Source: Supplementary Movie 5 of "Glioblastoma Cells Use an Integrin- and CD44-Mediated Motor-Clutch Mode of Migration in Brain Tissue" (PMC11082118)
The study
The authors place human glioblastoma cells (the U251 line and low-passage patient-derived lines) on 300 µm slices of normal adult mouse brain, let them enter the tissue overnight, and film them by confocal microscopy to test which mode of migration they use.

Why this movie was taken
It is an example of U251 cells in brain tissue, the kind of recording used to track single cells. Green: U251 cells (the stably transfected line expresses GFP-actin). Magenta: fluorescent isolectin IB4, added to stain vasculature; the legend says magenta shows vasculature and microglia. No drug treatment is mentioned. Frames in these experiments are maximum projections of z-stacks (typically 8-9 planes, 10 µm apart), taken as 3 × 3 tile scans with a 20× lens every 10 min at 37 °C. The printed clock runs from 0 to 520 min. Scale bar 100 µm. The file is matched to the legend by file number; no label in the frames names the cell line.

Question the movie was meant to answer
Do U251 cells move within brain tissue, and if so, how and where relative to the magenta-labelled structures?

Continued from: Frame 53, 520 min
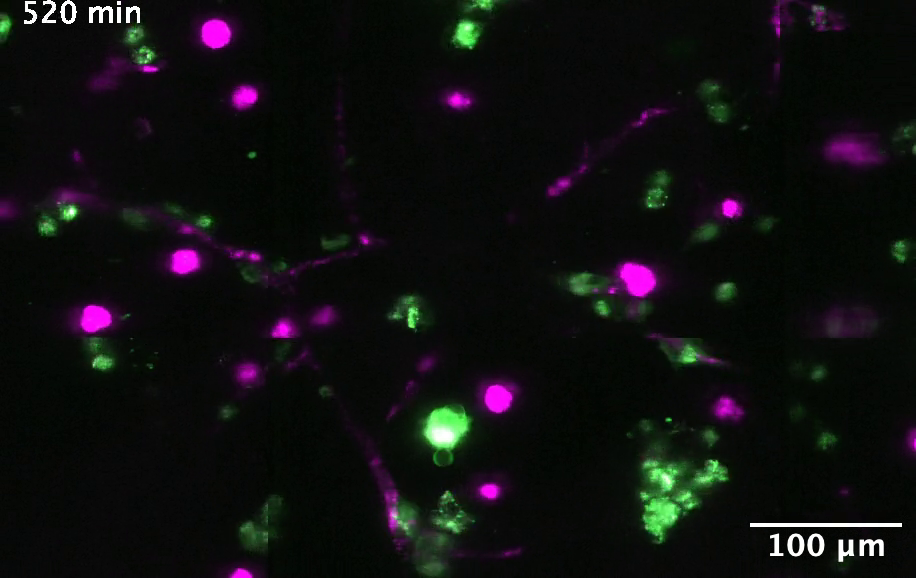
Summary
U251 cells behave in two ways in this slice. Those on lectin-positive strands, probably vessels, travel in steps from the first hour. On the vertical strand one faint cell covers about 60 µm by 160 min, pauses, then reaches the node about 150 µm down by 350 min and turns onto the oblique vessel's arm; a second follows from about 290 min. A slender cell leaves the thick vessel at about 110 min and travels nearly 200 µm in all, turning toward the branch point. Two rounded cells climb the lower vessel by about 30–70 µm before 180 min and part at a side branch. At the branch point, a cell protrudes and withdraws (0–110 min), hauls its rear forward about 20 µm (110–150 min), recoils about 10 µm, then repeats protrusion (260–290 min) and rear closure (340–350 min); from 460 min the mass resolves into two or more bodies, and the front one moves onto the next strand.

Cells off the vessels mostly round up, split into lobes, merge or fragment in place, so changing shape alone does not carry them. Probable microglia move among both groups.

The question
Largely answered. U251 cells move, and the obvious travel follows lectin-positive strands in several places from 20 to 520 min, mostly at some 10–50 µm per hour with pauses; directions vary. Most rounded cells away from strands show little net displacement. That contrast may not be general: in other work, U251 cells in mouse slices moved at indistinguishable rates near and away from vessels (PMC6818150), and many of the rounded cells here may be on the surface, stressed or dying. Elongation, rear retraction and shifting vessels favour adhesive, stepwise migration over blebbing, but this is inference: adhesions and forces are unseen, and 10 min intervals miss most blebs. Projection cannot show whether cells lie on, inside or above vessels. Faint cells and tile seams make some identities uncertain.

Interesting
Vessels shift beside moving cells. The node ahead of the vertical-strand cell comes about 16 µm toward it (20–140 min) and returns at 230–280 min as the cell moves on; a strand beyond the branch-point cell comes about 25 µm closer (150–290 min). Cells probably pull, as reported for U251 in slices (PMC6818150), though local tissue relaxation is possible. I am sure of most of the displacement, less of its cause. Laser-cutting the cell, or inhibiting myosin or integrins, should release the vessel.

Two cells in succession turn from the vertical strand toward the same arm (from about 380 and 500 min). A faint lectin link suggests one bending track; matrix left by the leader or a chemical cue could also steer them. I am moderately sure of the turns, not the cause. Following many junctions in 3D, and ablating leaders, would test this.

The brightest round cell grows an actin-rimmed sphere from 490 min, about 13 µm across and still enlarging at 520 min, without moving. It is probably a bleb of a stressed or dying cell. I am confident of the growth, not its cause. Death and membrane dyes, filming every few seconds, and myosin inhibition would distinguish stress from failed bleb motility.

